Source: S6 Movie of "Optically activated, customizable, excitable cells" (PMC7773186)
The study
The authors use BacMam viruses to give cultured HEK293 cells a blue-light-activated adenylyl cyclase (bPAC, which makes cAMP) together with ion channels, and image fluorescent sensors in them. The aim is a live-cell platform for screening calcium and voltage sensors.

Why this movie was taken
It is part of the test with a voltage sensor. The cells, called Kuhl-CKNaCx, carry bPAC, a cAMP-gated channel (CNG), the potassium channel Kir2.1, a bacterial voltage-gated sodium channel (NavD) and the gap-junction protein connexin-43. Green is ArcLight, a voltage sensor that is brighter when the membrane is hyperpolarized and dimmer when it is depolarized; it is also pH sensitive. The light that excites ArcLight also activates bPAC, so stimulation is continuous. Single panel, widefield imaging; the caption calls it a whole-well image. The printed clock runs from 0 to 495 s over 100 frames, about 5 s apart. Scale bar 15 µm.

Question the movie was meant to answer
Does ArcLight fluorescence change over time in these cells under continuous blue light, and if so, in which cells, when and how?

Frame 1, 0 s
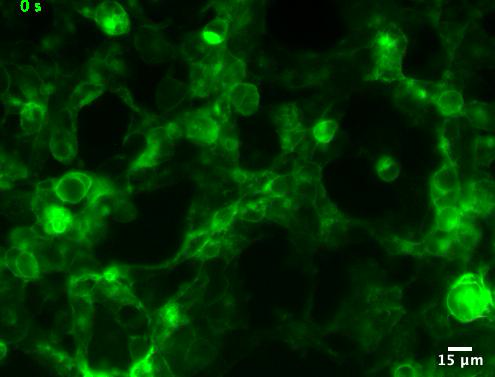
These HEK293 cells carry a light-driven circuit that converts blue light into a change in membrane voltage. Kir2.1 should hold each cell near the potassium equilibrium potential, well below the usual HEK resting level. Blue light activates bPAC, which makes cAMP; cAMP opens CNG channels, and the entering sodium and calcium depolarize the membrane. Once past threshold, NavD should open and make the depolarization regenerative, until Kir2.1 and channel inactivation restore rest. Connexin-43 could spread current between touching cells and synchronize them. ArcLight should therefore start bright and dim as cells depolarize, in one step or in repeated spikes.

At clock 0, the cells form a patchy network around cell-free gaps, with clusters in contact and some joined by thin processes, so electrical coupling is plausible but not shown. ArcLight outlines many cells as rings, as expected for a plasma-membrane sensor, but also fills the interior of some rounded cells, probably as protein retained in internal membranes that cannot report surface voltage. The large differences between cells probably reflect mostly uneven BacMam expression and cell thickness. The cells are presumably still near rest because cAMP has had little time to build up, but one frame cannot establish voltage; each cell's later change will be the test.

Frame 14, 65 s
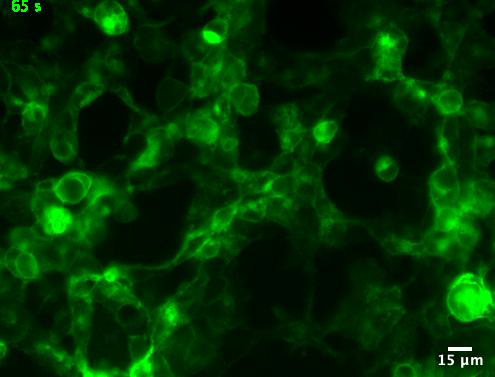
The circuit has not thrown most cells into depolarization during its first 65 s of blue light. ArcLight instead brightens slightly, by a median of about 2% and mostly within the first 25 s, which is the wrong direction for depolarization. Because nearly all cells share the rise, lamp warm-up or focus settling is more likely than a common hyperpolarization.

Two cells behave differently. A ring-shaped cell at the field edge below the large rounded cell loses about 15% within 45 s while the cells around it do not, and a small star-shaped cell at the edge of the network begins a slow decline of about 4%. Early depolarization would fit, but the ring was already fading at clock 0, so local settling or a pH change would fit too.

A bPAC-derived cyclase can drive CNG current in neurons after a 50 ms flash (PMC8522238), so CNG channels may already be open here. Kir2.1 probably explains the general quiet, since its outward current can cancel a small CNG current until that exceeds its capacity. No change passes between touching neighbours, so connexin-43 coupling remains untested, and 5 s sampling could miss brief spikes.

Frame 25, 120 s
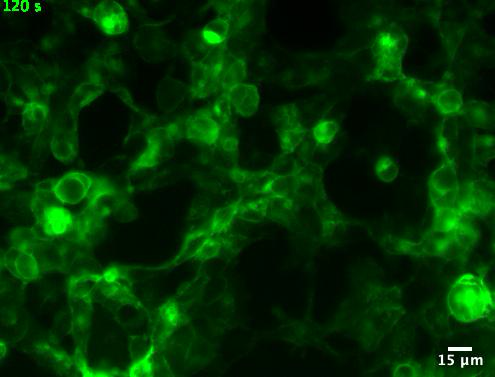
One cell now dims abruptly. The large, very bright rounded cell near the scale bar holds steady until about 65 s, then loses about 13% of its ArcLight signal by about 105 s, half of it by 75 s, and begins to recover slightly by 120 s. Its rim fades by about 20% without moving, while most other cells change by less than 1%. That selectivity argues against lamp drift or bleaching, and a fading rim is what surface depolarization should produce. Acidification, perhaps after calcium entry through CNG, could also dim this pH-sensitive sensor, and the nearly saturated core probably understates the loss inside.

The thin cell margin below the large cell-free gap fades by about 15% at nearly the same time. It lies some 85 µm away with no visible direct contact and its edge shifts slightly, so movement may contribute and coupling is not shown.

The fall takes tens of seconds, far slower than an action potential or ArcLight's own response. It fits cAMP gradually raising CNG current until Kir2.1 is overcome in some cells before others, which is a guess, since nothing here reports cAMP.

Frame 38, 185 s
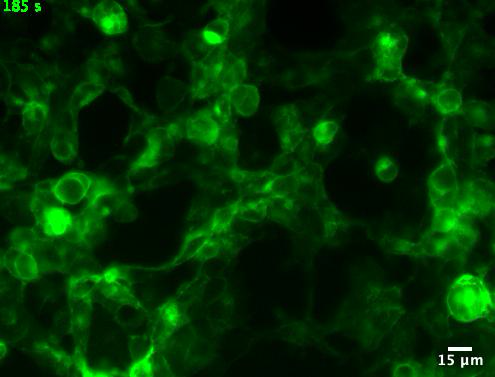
A second cell makes a distinct fall, this time in the central network. A small cell below the bright cell at the edge of the large gap had kept its ArcLight signal until about 150 s, then loses about 15% by 185 s, with half the loss by 170 to 175 s. Its bright and dim parts fade together, its outline neither shifts nor blurs clearly, and the surrounding cells lose only about 1%. Depolarization of that one cell would fit, as would local acidification; a general focus change or bleaching would not. The lower end of the central strand also fades from about 130 s, more gradually.

The large rounded cell remains about 8% below its starting signal, so its earlier fall was not a brief spike. Strong inward rectifiers shut down at depolarized voltages (PMC4145359), so a cell pushed past Kir2.1's working range could stay depolarized, but this movie does not measure that.

The filled cell in the left cluster moves the other way and is now about 19% brighter. Much of its signal is probably internal, so swelling, rounding or pH is more likely than hyperpolarization. Neighbours of the dimming cell have not followed, which gives no sign of tight connexin-43 coupling.

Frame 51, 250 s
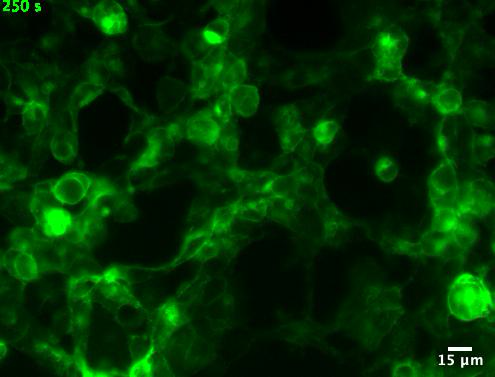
The response reaches a neighbouring cell. Directly beneath the central cell that dimmed around 170 s, an adjacent cell holds its ArcLight signal until about 220 s and then loses about 15% by 250 s. The two cells lie about 19 µm apart, centre to centre, and their falls about 55 s apart, while the first has begun a small recovery. Such a delay is far too long for direct electrical spread through connexin-43, which should take milliseconds. Slow passage of cAMP or another small molecule through the junctions is possible, but so are two cells crossing threshold independently. Depolarization and acidification would both dim the sensor.

The large rounded cell regains about a third to a half of its earlier loss by 240 s, and its upper part looks fuller and brighter. Partial repolarization would fit, though shape change or movement of internal membranes could contribute. The filled cell in the left cluster finishes a long rise, to about 24% above its start.

Most other cells barely change, so the responses are cell by cell rather than network-wide. Each is a slow fall lasting tens of seconds. NavD firing cannot be judged, because spikes could fall between frames.

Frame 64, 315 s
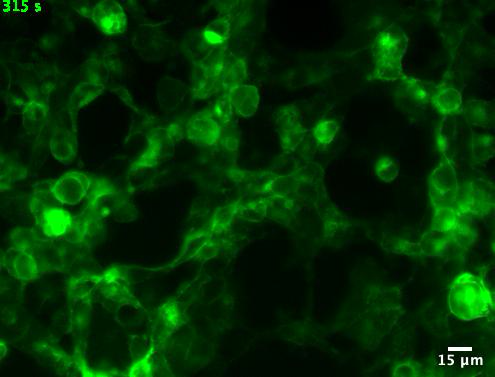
Two cells on the other side of the network now respond almost together. In the left cluster, the upper-left part of the large ring-shaped cell loses about 13% of its ArcLight signal from about 255 s, reaches a minimum near 285 s and has regained part of it by 315 s. Its rim dims along with its interior but stays in place. The small star-shaped cell about 50 µm away fades by about 16% over the same period, with half-falls near 260 and 265 s, but does not recover.

The ring cell's fall and recovery is the clearest reversible event so far. Irreversible bleaching cannot explain it, and unchanged neighbours argue against a focus change. A depolarization lasting tens of seconds, with Kir2.1 helping the cell back toward rest, is plausible, but a transient acidification would look the same. The near-coincidence could reflect coupling or chance; the movie shows no path between the two cells.

A triangular cell beside the chain along the large gap also drops by about 9% within some 20 s around 300 s. Elsewhere cells are nearly steady, including the large rounded cell, which slips back slightly. Without a dark baseline, the resting state before clock 0 remains unknown.

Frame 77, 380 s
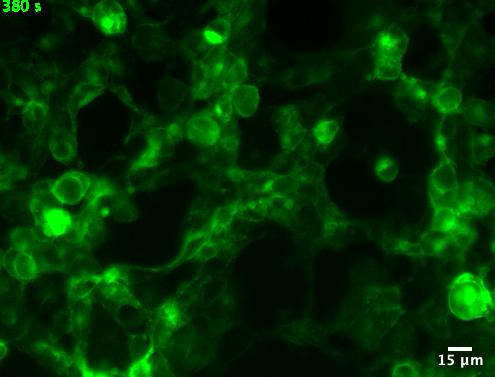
The left cluster adds a later responder. A faint cell on the side facing the cell-free gap, about 30 µm from the ring-shaped cell, loses about 10% of its ArcLight signal between roughly 305 and 340 s and stays low. Its half-fall comes about 55 s after the ring cell's, again a delay too long for simple current flow through connexin-43. The ring cell itself settles about 5% below its start.

The first central cell to dim begins a second, slower decline, while the adjacent cell that followed it stays roughly level. These two neighbours therefore do not share one time course, which suggests that any electrical coupling between them is weak, unless pH rather than voltage is setting the signal. The star-shaped cell keeps fading slowly, and its total loss now exceeds 30%.

The small rounded cell alone in the large gap holds its brightness within about 1%. Having no visible contact, it shows that not every cell responds and that isolation alone does not produce a response, although one cell, possibly unhealthy or missing part of the circuit, is weak evidence. Most other cells drift down by about 1%, which could be bleaching.

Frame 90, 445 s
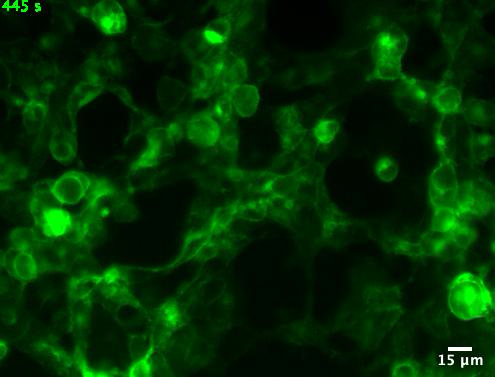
New cells are still responding in the eighth minute of blue light. The bright, tapering cell at the lower edge of the gap below the left cluster loses about 12% of its ArcLight signal between about 375 and 405 s, then holds that level. From about 410 s, a cell in the upper central group, beside a larger rounded cell, also begins to fade and is down by about 10% by 445 s. Their surroundings lose only about 4 to 6%, so these falls exceed the general drift.

The sensor's range gives a scale. In other HEK293 work, ArcLight loses 30 to 40% per 100 mV of depolarization (PMC4242678). A 12 to 15% fall would therefore correspond to roughly 30 to 50 mV if it were all voltage and all surface sensor; internal ArcLight would hide some of a real swing, while acidification would exaggerate it.

The spread of onset times, minutes apart under the same light, probably reflects different doses of bPAC, CNG and Kir2.1 from each virus. The large rounded and star-shaped cells now stay low. Spikes shorter than 5 s remain undetectable.

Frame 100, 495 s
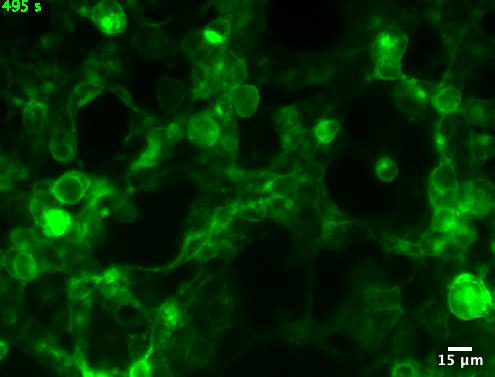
The cells end the recording in different states rather than on one shared plateau. In the upper central group, the cell that began to fade around 410 s continues slowly down, and the triangular cell beside the chain along the large gap, which had recovered from its drop near 300 s, fades again by nearly 10%. The star-shaped cell stays about 33% below its starting signal. The second central responder has slowly recovered to slightly above its start, whereas the first remains about 12% below. The left ring cell stays partly recovered. Most other cells lose about another 1%, a shared drift that bleaching could explain.

So ArcLight does change over time, but in individual cells and at different times: mostly a fall of about 10 to 15% over 20 to 50 s, some followed by slow partial or full recovery. Stable neighbours make bleaching or a general focus change poor explanations. Depolarization, as CNG current overcomes Kir2.1, is a reasonable reading, but a pH change remains an alternative and no dark period ties the events to light. There is no visible synchronous wave, and fast spikes would be missed at this sampling rate.

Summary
These HEK293 cells are built to turn blue light into depolarization. bPAC makes cAMP, cAMP opens CNG channels, and their inward current must overcome Kir2.1 before NavD can fire; connexin-43 could share the current between neighbours. ArcLight should dim as the surface membrane depolarizes.

Individual cells dim one after another. Most cells brighten by about 2% in the first minute, then drift down slowly. Against this background, the large rounded cell near the scale bar loses about 13% between 65 and 105 s. One central cell falls by about 16% around 170 s and an adjacent cell by about 15% around 230 s. The left ring-shaped cell dims by about 13% near 265 s and partly recovers, while a star-shaped cell about 50 µm away fades at the same time. Other cells follow near 300, 320, 390 and 420 s. The filled cell in the left cluster instead brightens by about 25% by 250 s.

CNG current overcoming Kir2.1 at different times in different cells would explain the falls, but the movie does not measure voltage separately from pH.

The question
Yes, ArcLight changes, in about ten cells or cell-sized areas of this field. Their falls are typically 10 to 15% over 20 to 50 s, at times scattered from the first minute to the end. The left ring cell and the large rounded cell partly recover, the second central cell recovers fully over minutes, and others stay low; the star-shaped cell ends about 33% dimmer. The surroundings usually change by only a few percent, and cell outlines mostly stay in place, so bleaching or general defocus is unlikely for most of these events. A companion movie of selected ArcLight activity includes the same large rounded cell.

Whether the changes are voltage, and whether light causes them, stays open: there is no dark baseline, no bPAC-lacking control and no pH control here. No field-wide synchrony appears, and 5 s sampling cannot show fast NavD spikes.

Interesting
1. Cells under the same light dim minutes apart. Different doses of bPAC, CNG and Kir2.1 could set each cell's threshold time. I am confident of the timing, but only moderately of the cause. Tagging each channel with a distinct marker and comparing dose with onset would test it.

2. Two adjacent central cells dim about 55 s apart, and a cell in the left cluster follows the ring cell by about the same delay. This is too slow for current through connexin-43, but cAMP or another small molecule might pass through the junctions. My confidence is low, as chance could produce two such pairs. A gap-junction blocker, or cells without connexin-43, with a cAMP sensor would test it.

3. The filled left cell brightens while others dim. Rounding, swelling or a pH change acting on internally retained ArcLight could explain it better than hyperpolarization, and growing saturation hides both its detail and the full size of the rise. I am sure of the rise but not its cause. A pH-matched control sensor and unsaturated z-stacks would separate these.

